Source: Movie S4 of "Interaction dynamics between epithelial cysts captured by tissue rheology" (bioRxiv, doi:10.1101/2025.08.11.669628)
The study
The authors grow cysts, each a fluid-filled lumen enclosed by a single layer of MDCK (dog kidney) epithelial cells, in Matrigel. They film how neighbouring cysts interact and measure the mechanical properties of single cysts, comparing wild-type cells with cells lacking E-cadherin.

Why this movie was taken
It is one of the mechanical measurements. A single wild-type cyst, 4 days after seeding, is held at the mouth of a passivated glass micropipette (left) connected to a pressure controller that applies suction. The length of cyst inside the pipette is followed over time, for use in estimating the viscosity of the cell layer. The image is greyscale, from a wide-field microscope with a 20x air objective; no fluorescent marker is described for this movie. One panel. The printed clock is in min:s and runs from 00:00 to 11:20 over 69 frames, so about 10 s per frame. Scale bar 20 µm. The applied pressure is not stated for this movie.

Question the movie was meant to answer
How does the part of the cyst at the pipette mouth behave over time under suction, and at what rate does anything change?

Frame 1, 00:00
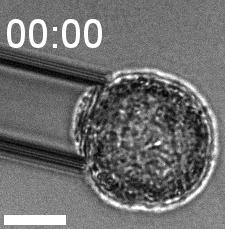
A cyst of MDCK cells is a closed epithelial shell. In such cysts, the apical surfaces normally face the lumen and the basal surfaces face outward, E-cadherin junctions couple the cells' actomyosin cortices, and tight junctions seal in fluid driven by ion transport. Shape therefore reflects a balance between lumen pressure and tension in the cell layer. Suction pulls a patch of that layer inward. An elastic shell would deform quickly and then stop, whereas a viscous one would keep creeping as cells stretch, slide past one another or remodel their junctions. The creep rate, with the pressure and pipette size, gives the layer's effective viscosity. Lumen fluid may also be displaced or leak, which would complicate that reading.

At time zero the cyst is already gripped: a shallow cap of the layer bulges roughly 7 µm into a mouth about 23 µm wide, well short of a hemisphere. The layer is probably not fresh. The companion Movie S3 appears to show this same cyst drawn from a 3 µm cap to about 13-14 µm in two abrupt steps, then released, and its last frame closely matches this first one. The cap is therefore probably deformation left from that test, perhaps with weak holding suction. The rest, about 45 µm across, stays round with a smooth, continuous outer edge, so tension there appears fairly even and the layer unbroken. Cells above and below the focal plane overlap in this unlabelled view, so individual junctions and the lumen boundary cannot be resolved; the small bright streak near the centre might be part of the lumen, but that is a guess.

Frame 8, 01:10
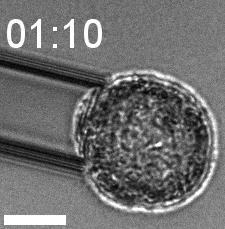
Over these 70 s the cyst holds its shape against the pipette, with no measurable creep: the cap still reaches about 7 µm into the mouth. Pipette and cyst drift together by under 1 µm, so the tongue has to be measured relative to the glass rim. Any real advance is probably below 0.5 µm, or slower than roughly 0.4 µm/min.

The layer is therefore near balance with whatever suction is acting, probably through cortical actomyosin tension and lumen pressure, with junctions keeping the shell continuous. A cap left over from an earlier aspiration and now nearly settled under weak holding suction would behave this way; very slow flow would look the same over one minute. The pressure is not given, so resistance to a real test load cannot be read from this stretch. The unbroken outline and unchanged overall size give no sign of rupture or large fluid loss. Small changes in the granular interior may be organelle movement or slight focus shifts; they do not show cells changing neighbours.

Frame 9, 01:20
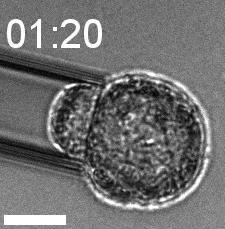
The cyst gives way abruptly: within one 10 s interval its aspirated cap grows from about 7 to 14-15 µm, past a hemisphere for this mouth. That is at least 0.7 µm/s, about 100 times the earlier upper limit on creep. Such a jump after 70 s of stability most likely means suction was stepped up, though the pressure is not shown. Two similar jumps, each within one 3 s frame, occur in Movie S3, a test of critical pressure that appears to use this same cyst, which favours a pressure step over spontaneous yielding of the layer.

Cells have stretched or been drawn into the pipette, filling the tongue with granular material behind a smooth, unbroken front. The body outside shrinks by roughly 2 µm along the pipette axis, so material moved inward without obvious large fluid loss. Ten seconds is probably too short for much junction remodelling, favouring mainly elastic stretch; later creep would reveal viscosity. The dark line across the neck is the glass rim, not a cell boundary.

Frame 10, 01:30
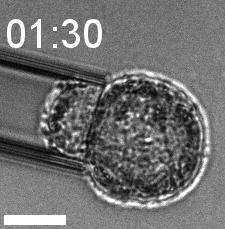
The cyst keeps flowing into the pipette but more slowly: the tongue gains about 2 µm, reaching 16-17 µm, at roughly 0.2 µm/s against at least 0.7 µm/s in the previous interval. This slowing is what a viscoelastic layer would do after a fast stretch, with junctions, cortices and friction on the glass taking up load. Suction still rising, or cells yielding locally, would also give continued advance, so this is not yet a clean viscosity reading.

The leading surface also changes character. Its smooth rim becomes blunter and breaks into small bumps, while the rim of the body outside stays smooth. The pulled cells may be bulging individually or blebbing where membrane detaches from cortex, or a tensioned outer coat, perhaps basement membrane, may have torn. These are guesses, though the change being confined to the tongue argues against general defocus. The body shrinks only slightly, by under 1 µm, so collapse or major fluid loss is not evident.

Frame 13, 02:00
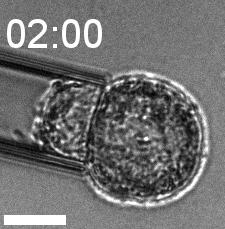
The aspirated part of the cyst keeps advancing but slows again. Its foremost edge gains about 2 µm in 30 s, to roughly 18-19 µm inside the rim, averaging about 0.07 µm/s against 0.2 µm/s before, with little gain in the last 10 s. This fits a viscoelastic layer settling after a fast stretch.

The advance is uneven: the upper corner gains about 1.5 µm, while the lower corner gains up to 4 µm and fills out the front. By 02:00 a clearer inner contour lies several micrometres behind a ragged fringe, and a small fragment appears ahead in the pipette. Cells at the tip are therefore probably blebbing, loosening or shedding material, so the leading edge may overstate flow of the intact layer. A rounded bump about 3 µm wide at the upper corner persists for at least 20 s, as a bleb or bulging cell might. A torn outer coat remains possible.

The body outside stays smooth and narrows by about 1 µm across the pipette axis, consistent with the body feeding the tongue rather than with major lumen drainage.

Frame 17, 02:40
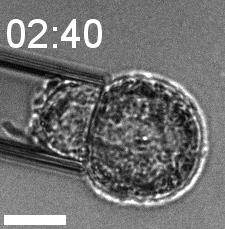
The cyst's creep is slowing further. The tongue's foremost edge gains only about 1 µm in 40 s, roughly 0.025 µm/s or a third of the previous average, so the load is increasingly carried by the cell layer, as expected in viscoelastic settling. The upper corner now catches up by 1-2 µm, evening out the front.

Behind that front, the layer shows a clearer, smoothly domed contour, while the fringe ahead of it becomes a chain of rounded bumps 2-4 µm wide. That pattern favours blebs or loosened cells on a still-coherent layer over general breakup, and the dome is probably the better boundary for viscosity.

The supposed loose fragment now looks like the visible part of a strand: it lengthens steadily to about 8 µm, pointing up the pipette, and appears to join the lower front. Suction may be drawing out membrane, a stretched bleb or torn basement-membrane material. The body outside barely changes, so major lumen leakage remains unlikely.

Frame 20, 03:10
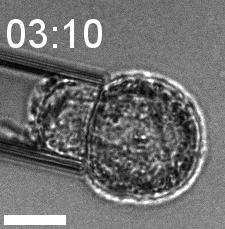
The cyst keeps creeping into the pipette without clear further slowing. The fringe and the domed contour behind it each advance roughly 1 µm in 30 s, about 0.03 µm/s, close to the previous rate within measurement error. The fast relaxation may therefore be giving way to steadier viscous flow, in which cells stretch, slide on the glass or remodel junctions; none of these can be resolved here. The body outside shortens by perhaps 0.5 µm and stays smooth, consistent with the layer feeding the tongue without major lumen leakage.

The fringe's separate bumps become a more continuous, rounded rim a few micrometres ahead of the dome. Blebs may be enlarging and merging in outline, or loosened cells may be bulging together. The strand at the lower front has thickened to a band about 3-4 µm wide with a paler interior, and it runs beyond the field. That makes a thin shred of basement membrane less likely than drawn-out membrane or a stretched cell, though a folded sheet could look similar.

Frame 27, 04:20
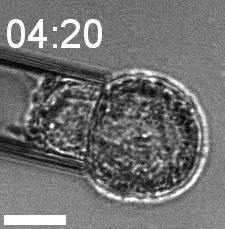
The cyst's creep slows again, which weakens my earlier suggestion that it was entering steady flow. Allowing for a pipette drift of under 1 µm, the tongue's front gains about 1-1.5 µm in 70 s, roughly 0.02 µm/s against 0.03 before. The domed contour behind it also advances, by about 0.5 µm relative to the glass rim. The coherent layer is therefore still creeping, at under half the speed of the tip, as cortices, junctions and perhaps wall friction take up more of the load.

Most change is at the tip. The rounded rim breaks up within about 20 s, leaving an irregular front. At 03:40 a faint rounded outline lies ahead, and by 04:00 thin, pale extensions run along the upper wall. These could be blebs collapsing and reforming, or membrane or matrix pulled from the tip; the fringe is therefore a poor guide to layer viscosity.

The body outside keeps its size and smooth edge, so there is still no sign of major lumen leakage.

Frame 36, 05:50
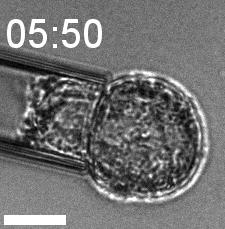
The cyst keeps creeping up the pipette at much the same pace. Its front gains roughly 1.5-2 µm relative to the rim in 90 s, about 0.02 µm/s, spread through the interval rather than in a late burst. The upper half gains at least as much as the lower front, which pushes ahead and then falls back slightly.

The domed contour advances only about 0.5 µm and becomes harder to trace, leaving a granular zone roughly 8-9 µm deep ahead of it. Cells at the tip are therefore probably stretching, swelling or loosening on top of a slower flow of the whole layer. That thickness could also fit a cell layer with the dome as its inner, lumen-side face, so my earlier preference for the dome as the layer boundary is less secure.

The lower strand shortens and is gone by 05:20, as the thin upper extensions also disappear; retraction, detachment or being overtaken by the front could explain this. The outer body stays smooth and nearly unchanged in size, against major lumen drainage.

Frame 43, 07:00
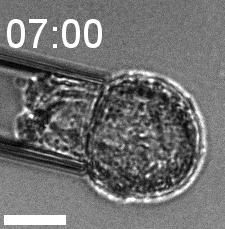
The cyst's intact layer is still creeping slowly under the suction, while its tip cells keep changing shape. Cyst and pipette drift together by up to about 1 µm; relative to the rim, the front gains about 1 µm in 70 s, roughly 0.014 µm/s, and the granular material behind the dome advances almost as much, by 0.6-0.9 µm. Tip and layer therefore move nearly together here, which fits slow viscous flow of the whole tongue better than swelling of the tip alone.

At the tip, small rounded outlines 3-4 µm wide appear by 06:20, consistent with blebs. The ragged lower front then rounds up, mostly after 06:50, leaving two lobes about 10 µm wide with a cleft between them. Their size suggests individual cells bulging on either side of a junction, but a large bleb could also form this quickly. Long contours along the upper pipette wall may be stretched cells lining the glass, which would support the dome as the layer's inner face.

The body outside shortens by at most about 0.5 µm and stays smooth, so large lumen drainage remains unlikely.

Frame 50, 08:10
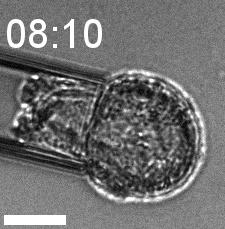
The cyst creeps on, slightly more slowly, with its tip cells changing shape more than the layer flows. After allowing for pipette drift, the front gains about 0.8 µm in 70 s, roughly 0.01 µm/s, while the granular material behind the dome advances about 0.3-0.4 µm. The layer is approaching balance with the suction but has not clearly reached it. The upper lobe gains about 1 µm and fills out into a rounded bulge by 07:40, evening the front.

A small round outline beside the upper wall fades after 07:20 and is gone or nearly so by 07:40. A bleb drawn back as cortex reassembles beneath its membrane could do this within a minute, though the advancing lobe could have absorbed it. The lower lobe loses its smooth outline, yet the cleft persists, modestly favouring two neighbouring cells over one large bleb.

The inner dome now reads as a continuous arc 6-8 µm behind the front and running back along the upper wall, which supports a cell layer around a drawn-in lumen. The outer body is nearly unchanged, so major drainage remains unlikely.

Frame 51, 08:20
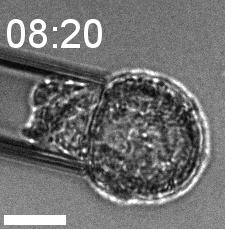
The cyst abruptly reverses: within one 10 s interval its tongue recoils toward the pipette mouth, the upper lobe by about 4 µm and the lower front by about 3 µm, or at least 0.3-0.4 µm/s. The glass rim hardly moves, while the far side of the body shifts outward by about 1.5 µm, so cells and probably lumen fluid are returning to the body. This speed after minutes near balance most likely means suction was lowered or released, though the pressure is not shown; active contraction would usually be slower.

The prompt recoil reports elastic energy stored in cortices and junctions. Most of the tongue nevertheless remains, either because recovery is viscous and unfinished or because cells have remodelled.

The smooth inner arc gives way to oblique, crumpled contours, and the tongue partly parts from both walls. The layer is probably slackening and folding around a shrinking lumen pocket, with little adhesion to the glass. The body's outline remains unbroken.

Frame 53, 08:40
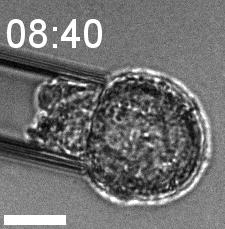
The cyst keeps recoiling, but much more slowly. Both lobes of the tongue withdraw another 1-1.5 µm in 20 s, about 0.06-0.07 µm/s against at least 0.3 µm/s in the previous interval. The rim is nearly still and the far side of the body moves out by no more than about 0.3 µm. A fast elastic release is thus giving way to a viscous return, in which relaxing cortices and junctions pull against internal dissipation and perhaps wall friction. Most of the tongue remains inside, so the earlier stretch is far from recovered.

The upper lobe rounds up, showing a nearly complete outline about 7-8 µm wide, and a small bright bump fills the cleft beside it by 08:40. A single cell whose cortex is no longer stretched would round like this, supporting the idea that the lobes are individual cells; a large bleb is still possible. The bump may be a bleb or slack membrane. The body's edge stays unbroken.

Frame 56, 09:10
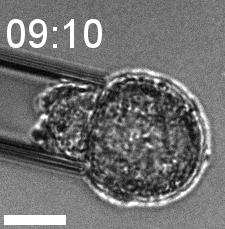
The cyst continues its slow viscous return after the elastic release, without slowing yet. The lower tip withdraws about 2 µm in 30 s, roughly 0.06 µm/s and close to the previous rate, while the dense granular part of the upper lobe retreats faster, by about 2-2.5 µm. Relaxing cortices and junctions are probably still pulling the tongue back against internal dissipation, and part of the earlier stretch remains.

The upper lobe loses its squared corner and slopes away from the wall, consistent with little adhesion to the glass. Its nearly complete outline also disappears, which weakens my reading of it as a single rounding cell. By 09:10 a pale, granule-poor rim extends 1-2 µm ahead of it, perhaps a bleb or slack membrane left as the cell contents retreat. The lower tip condenses into a compact knob about 4 µm wide, possibly a loosened cell or a fragment.

The body barely enlarges. A small notch becomes clearer in its far edge, perhaps a groove between cells as tension falls, but there is no sign of rupture or collapse.

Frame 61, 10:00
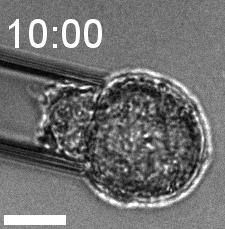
The cyst's viscous return runs down within this interval. The lower tip withdraws about 2-3 µm, nearly all of it by 09:40 at close to the previous rate of roughly 0.07 µm/s, and then almost stops. The bright cleft between the lobes barely moves throughout. The elastic drive from cortices and junctions is probably running down, yet most of the tongue remains inside. That could reflect incomplete relaxation, lasting rearrangement or some remaining suction.

The upper lobe's granular mass retreats about 2 µm, leaving a pale fringe. That fringe gathers into a ring about 3 µm wide by 09:30-09:40, then breaks into an irregular edge with a faint thread by 10:00. A bleb forming and collapsing fits this timing, though slack membrane or matrix could fold similarly. The lower knob shrinks and flattens without separating, which weakens the loose-fragment reading.

A smooth inner arc becomes clear again a few micrometres behind the front, so my earlier crumpling lumen pocket was probably at most transient. The outer body barely enlarges and its notch softens, with no sign of rupture.

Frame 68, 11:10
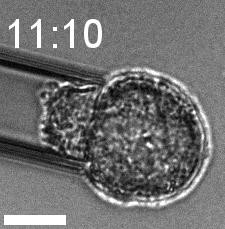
The cyst's return is close to a stop. The lower tip withdraws by only 0.5-1 µm in 70 s, about 0.01 µm/s or less, while the middle of the front, the granular interior of the tongue and the outer body hardly move. Roughly 16-17 µm of tongue remains, over twice the starting cap, so only about half the aspirated length has been recovered. The elastic drive is probably nearly spent, leaving lasting stretch or rearranged junctions, though residual suction or wall friction could also hold the tongue.

The upper corner stays active. A faint round outline at 10:10 becomes two rounded protrusions, each 3-4 µm wide, by 10:20; they then shrink slightly and darken over 50 s. In other cells, blebs typically expand over 10-30 s and are drawn back over 1-2 min as a cortex reforms beneath the membrane (PMC4632591). The timing here fits that, though slack membrane remains possible.

The inner arc dissolves into granular, irregular contours, so it is an unreliable marker of the lumen face.

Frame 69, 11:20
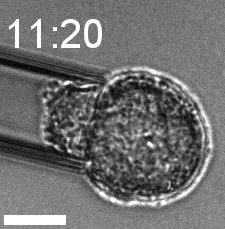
The cyst changes little in these last 10 s, so it ends the movie near rest but not restored. The front sits perhaps 0.5 µm closer to the mouth, too near the measurement error to give a rate, and the rim and outer body are essentially still. About 16 µm of tongue remains, against the 7 µm starting cap. Either cells and junctions have kept a lasting deformation, or residual suction and wall friction still hold them; the movie cannot separate these.

At the upper corner, the two rounded protrusions become less distinct and blend into the front, continuing the slow condensation expected of retracting blebs, though slack membrane is not excluded.

Overall, the layer jumped inward, crept at a rate that fell from about 0.07 to 0.01 µm/s without clearly stopping, then recoiled quickly, withdrew for just over a minute more and nearly stopped. That is viscoelastic behaviour with incomplete recovery, and no rupture or large lumen drainage was evident. The active tip makes the foremost edge an imperfect measure of layer viscosity.

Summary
An MDCK cyst is a closed cell layer around fluid. Cortical actomyosin, cell junctions and lumen pressure probably set its resistance to suction; none is labelled here. From 00:00 to 01:10 the layer held a 7 µm cap in the pipette without measurable creep. This cap was probably left from an earlier aspiration, because Movie S3 appears to show the same cyst drawn in, released and ending in this shape. By 01:20 the cap had jumped to 14-15 µm, most likely because suction was stepped up. It then crept inward at a falling rate, reaching about 19 µm by 02:00, 23 µm by 05:50 and 25 µm by 08:10, with no clear stop. Meanwhile the tip became ragged, with bleb-like bumps and, later, two lobes. At 08:20 the tongue recoiled 3-4 µm within 10 s, probably because suction was lowered, then withdrew more slowly until about 09:40 and nearly stopped. About 16 µm remained at 11:20, so about half of the added length was recovered. The cyst thus behaved viscoelastically, storing part of the load and dissipating or retaining the rest, with no evident rupture or collapse.

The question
Partly answered. The aspirated part jumps in at 0.7 µm/s or more (01:10-01:20). It then advances at about 0.2 µm/s to 01:30, 0.07 to 02:00, 0.025-0.03 to 03:10, 0.02 to 05:50, 0.014 to 07:00 and 0.01 to 08:10. Over 03:10-08:10 the front averages about 0.018 µm/s, while material behind it moves about 0.006-0.008 µm/s, so the chosen edge changes the viscosity roughly twofold. The tongue recoils at 0.3-0.4 µm/s (08:10-08:20), then returns at about 0.06-0.07 µm/s to roughly 09:40 and 0.01 or less afterwards. The sequence of behaviours is clear. Viscosity cannot be obtained from these frames alone: pressure is not stated, the steps are inferred, and wall friction is unmeasured.

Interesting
1. Bleb-like bumps form almost only on the aspirated tip, from 01:30 onward, and persist after recoil. Suction may detach membrane from cortex, or loosen cells or basement membrane. Their localisation is clear; calling them blebs is moderately secure, helped by swelling within 10-20 s and slow shrinkage. Membrane and F-actin reporters, a laminin label and blebbistatin would separate these options.

2. The cyst keeps about 9 µm of added tongue after the probable release. In Movie S3, after a smaller and shorter aspiration, the tongue fell from about 14 to 7 µm within about 70 s, against a 3 µm start. Recovery here is less complete over a longer wait, which suggests that more was remodelled or dissipated, but residual suction and friction are equally possible. The retention is certain, its cause is not. Longer recovery at logged zero pressure, with labelled junctions to follow neighbour exchange, would test this.

3. The body outside narrows from roughly 44 to 41 µm across while the tongue is long, then widens again to 43-44 µm. A rough estimate keeps body plus tongue volume constant to within about 6%, so the lumen may stay sealed. Confidence is low to moderate, from one focal plane. A lumen dye with 3D imaging would measure volume and leakage directly.

